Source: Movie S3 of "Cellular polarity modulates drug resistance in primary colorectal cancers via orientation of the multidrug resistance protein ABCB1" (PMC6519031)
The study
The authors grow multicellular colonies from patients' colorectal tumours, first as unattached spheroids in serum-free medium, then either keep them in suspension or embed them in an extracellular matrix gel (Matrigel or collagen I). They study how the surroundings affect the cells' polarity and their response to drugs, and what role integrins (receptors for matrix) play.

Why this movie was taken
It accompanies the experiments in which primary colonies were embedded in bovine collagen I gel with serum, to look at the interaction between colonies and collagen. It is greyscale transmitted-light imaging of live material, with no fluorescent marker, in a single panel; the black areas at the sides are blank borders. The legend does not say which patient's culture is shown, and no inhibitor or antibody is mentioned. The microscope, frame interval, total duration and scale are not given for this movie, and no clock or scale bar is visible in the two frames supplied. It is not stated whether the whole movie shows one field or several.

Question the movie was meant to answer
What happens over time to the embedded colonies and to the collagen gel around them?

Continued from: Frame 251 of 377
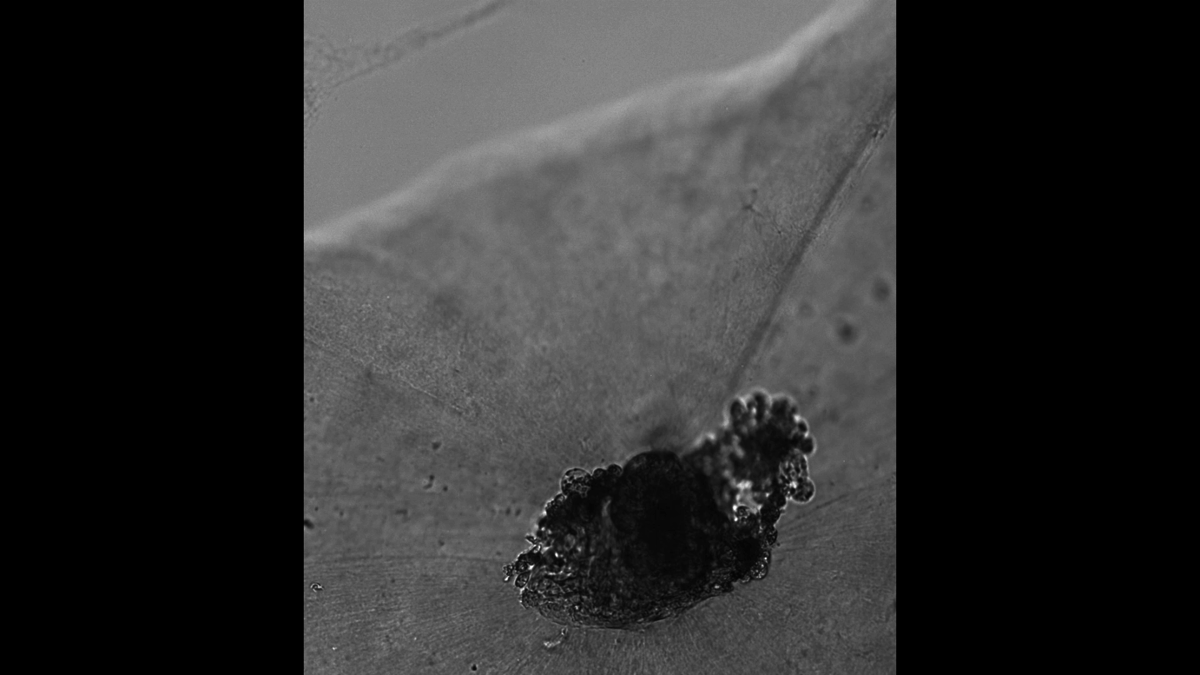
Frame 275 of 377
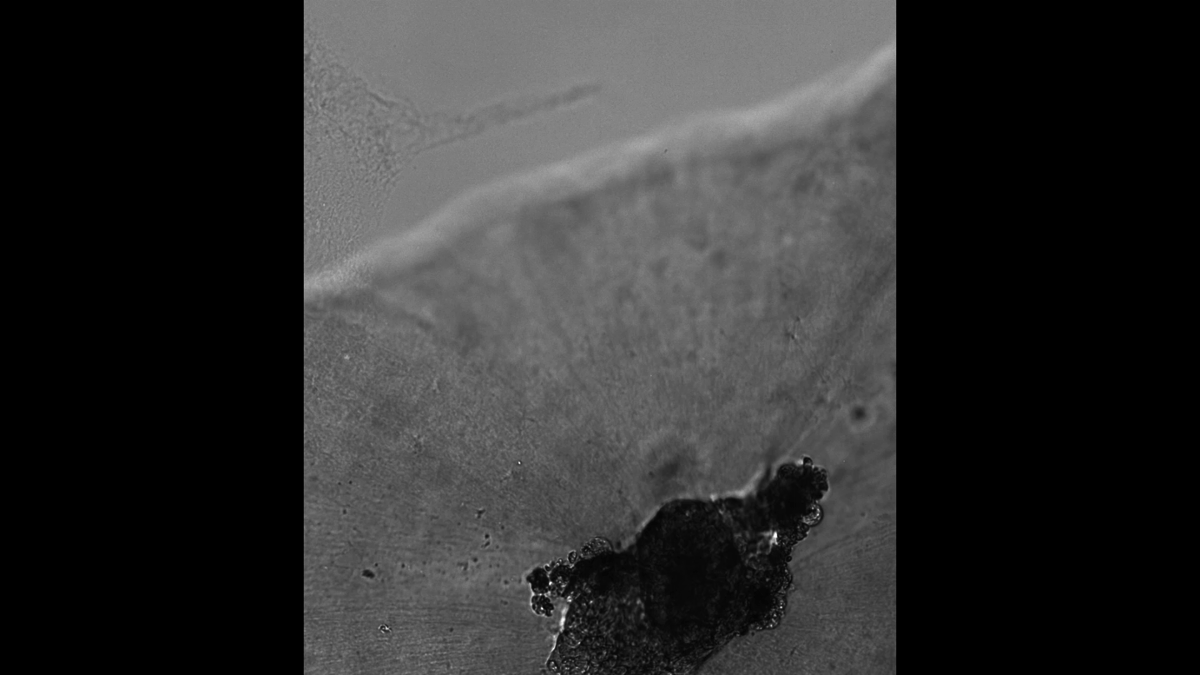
The colony keeps reeling in matrix while its parts rearrange under that load. Gel markers on the beaded flank move sideways about twice as far as the epithelium does, so convergence persists on top of carriage. The free edge retracts only about as far as the colony sinks, yet a spiky marker in the upper gel travels more than twice as far; layers are probably shearing or folding, not just compacting. The crease drifts aside and fades, through slackening or loss of focus. A thin sheet and strand beyond the edge also approach, perhaps a collagen remnant.

Early on, the beaded fringe is pulled into a point and a cleft opens between it and the apron, leaving it as an arm of rounded cells. A small branched body just off the apron's lower rim meets it at the same time; since it began detached, capture fits better than an outgrowth. Opposite, the bridge to the lobed cluster becomes darker with a taut upper rim, and the gap at its base shrinks, so I was probably wrong to read it as loosening. Tilting could contribute to both. Most of the lower rim then leaves view, so later invasion there cannot be judged; none shows elsewhere.

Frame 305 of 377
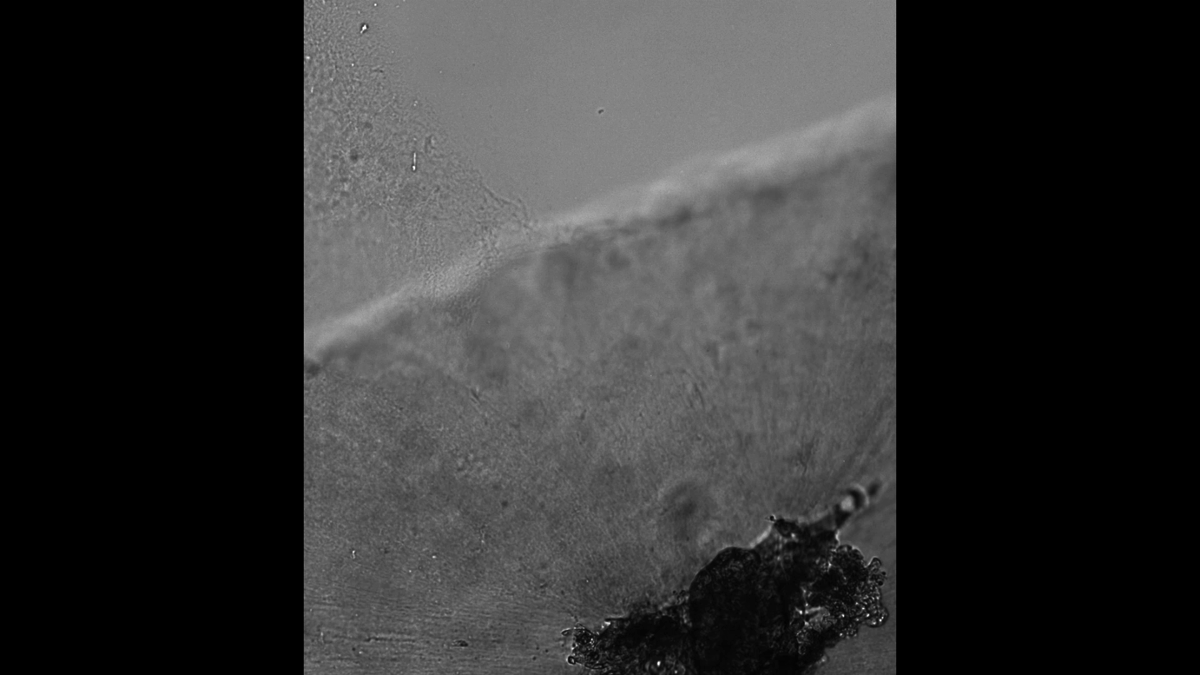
The colony keeps drawing in matrix from several depths, and its periphery folds under the load. The free edge again retracts only about as far as the colony sinks, but the spiky marker above travels more than twice as far and a dark marker beside the beaded arm converges sideways. The thin sheet and strand beyond the edge now reach and overlap it. They are probably a collagen layer mechanically linked to the gel, although at another depth.

The beaded arm is pulled into a dark, tapered flank where gel fibres converge, consistent with concentrated traction. Opposite, the lobed cluster swings down against the epithelium, and its basal gap becomes visible again, so the earlier shrinkage was not lasting closure. From mid-interval, an out-of-focus, rounded projection emerges above it and nearly meets an approaching dark body. Tethering and capture seem likelier than sustained invasion, though tilt could expose it. A small pointed protrusion on the ridge lengthens, then largely flattens.

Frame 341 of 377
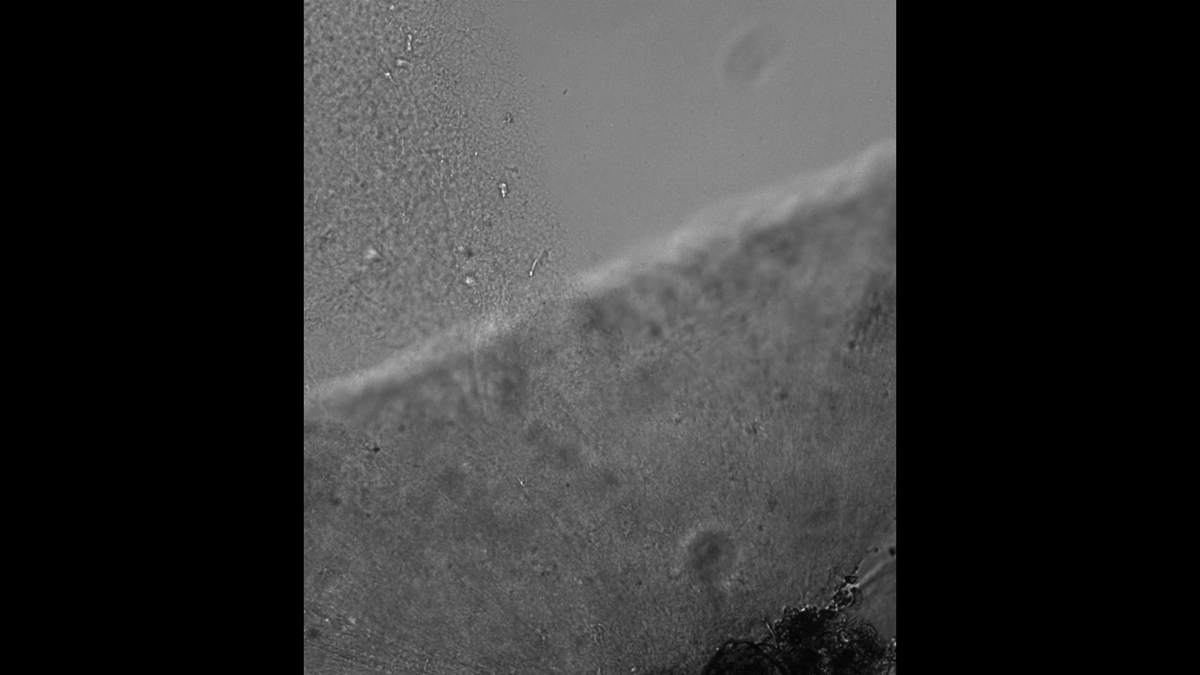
The gel is still flowing toward the colony, but its layers no longer move as one. The colony sinks nearly twice as far as the free edge retracts, while the thin sheet beyond that edge slides over it much farther than the edge itself moves. A dark marker near the edge also moves sideways toward the colony's side, so convergence persists. Layers are probably shearing at different depths. The colony outpacing the edge weakens my view that a poorly anchored edge explains its descent; tension in the gel below, perhaps from cells out of view, may contribute.

The rounded projection thins into strands leading to separate dark bodies, beside a clear wedge that may be a fold or tear. This favours tethering over invasion, although refocusing contributes. The out-of-focus body beside the epithelium lags behind it, so it is not being captured. A pointed fragment or cell appears near the dome midway and ends against the ridge, probably gel-borne. Most of the colony has left view, so its cohesion and invasion below cannot be judged.

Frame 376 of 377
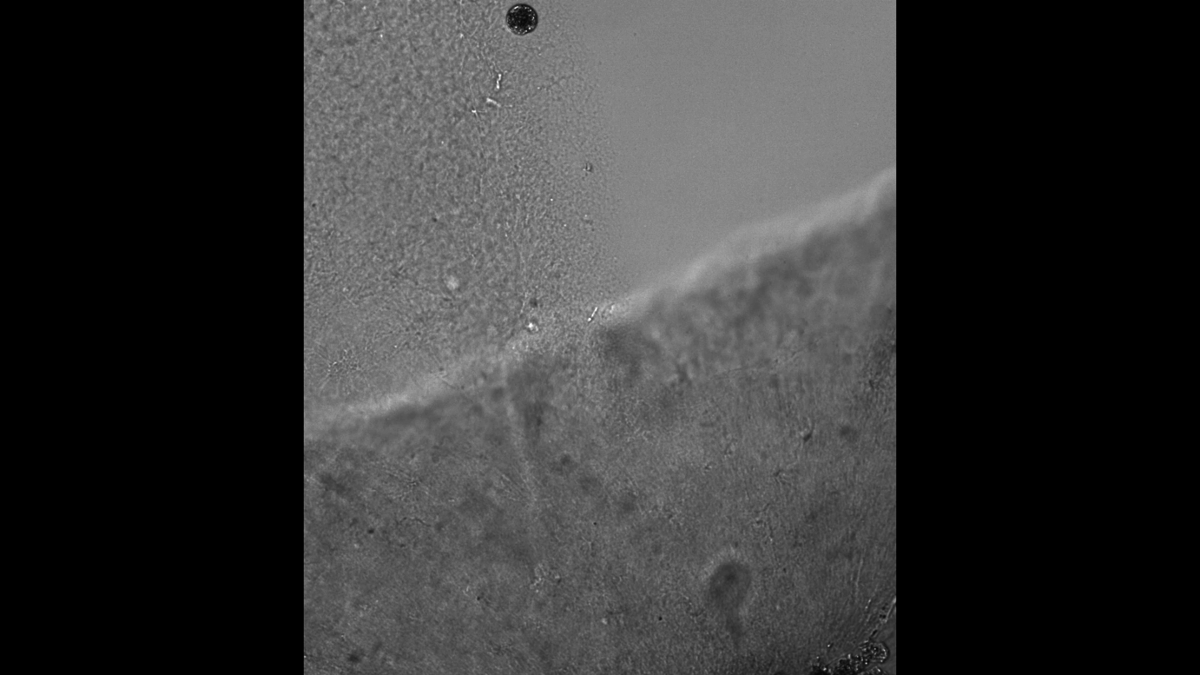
The gel is still being drawn toward the colony as the movie closes, now with very uneven strain between layers. Markers in the thin sheet slide toward the colony's side well ahead of the free edge, and the trailing ones travel farther than the leading ones, so the sheet itself is shortening. A dark, round body enters with the sheet at the same pace, so it is carried; a compact spheroid or a bubble would both fit.

Within the gel, a pale crease lengthens from the free edge from mid-interval, probably renewed buckling under the load. The out-of-focus body gains a tail pointing to the colony yet lags behind it; tension or refocusing could explain this. On the ridge, the pointed fragment remains as a thin process that swings flat without growing longer, more like a stiff, gel-borne piece than an invading cell.

The colony again sinks more than the edge retracts, so traction or anchorage beyond view remains likely. At the end only a few rounded cells stay visible, flanked by aligned fibres. The movie therefore documents sustained gel remodelling without clear sustained invasion, though the colony's final shape cannot be judged.

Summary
A colorectal cancer colony works as a contractile epithelium: cell-cell junctions hold it together while, presumably, actomyosin pulls on collagen through integrins. No clock is shown, so times are frame numbers; each image is held for about six frames, so only 63 moments are recorded and apparent jumps are not pulses of contraction.

At frame 1 the colony is smooth, with a striated rim, in a nearly uniform gel. By frame 23 fibres radiate from it and gel above it closes in from both sides; by frame 53 gel landmarks converge on both flanks. By frame 101 the radial fan is dense, and rounded cells and clumps crowd the fringe. From about frame 173 the epithelium becomes angular, as if strained between attachments. From about frame 185 what looks like the gel's free edge retracts into view, and around frames 215–233 a crease links it to the colony. By frame 275 the colony has spread into an irregular mass with side arms, partly perhaps through tilt. It then largely leaves view, while a thin sheet slides over the retracting edge until frame 376. Part of the early movement is probably drift, and much of the late movement is carriage with the gel.

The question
The movie answers the question partly. It is clear for the gel: collagen aligns radially (frames 23–101), is drawn inward, and retracts on a large scale (frames 185–376). The embedded colony changes from a smooth body into an angular, lobed one (frames 1, 101, 215 and 275), and single pointed processes do not persist or lengthen steadily, so I see no clear sustained invasion up to frame 275. Later its lower side is out of view, so its final shape is unknown. The movie cannot show whether integrins are required, whether polarity reverses, or whether collagen is degraded. Nor can it assign all the pull to this colony, since others may lie outside the field.

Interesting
First, the fringe of rounded cells appears, regroups and joins the colony instead of simply dispersing. It could be dying cells, blebbing contractile cells or material gathered by the gel; I am unsure. Death and membrane reporters, with single-cell tracking, would separate these.

Second, the smooth, striated rim gives way to an angular, lobed outline with visible rounded cells. Tension may be flattening columnar cells or rearranging contacts, perhaps with altered polarity: other colorectal cancer organoids are apical-out in suspension and apical-in in collagen (PMC11794978). The shape change is fairly certain, its cause is not, and focus or tilt contributes. Three-dimensional imaging of actin, E-cadherin and apical markers, with and without β1-integrin or myosin inhibition, would test it.

Third, the colony outpaces the gel around it between frames 23 and 53, and the free edge after frame 305, suggesting a pull or anchorage beyond view. Several colonies might pull on one another through shared collagen; this is a guess. Beads in the gel, wide-field imaging, laser cutting of the fibres, and single-colony and cell-free gels would test it.

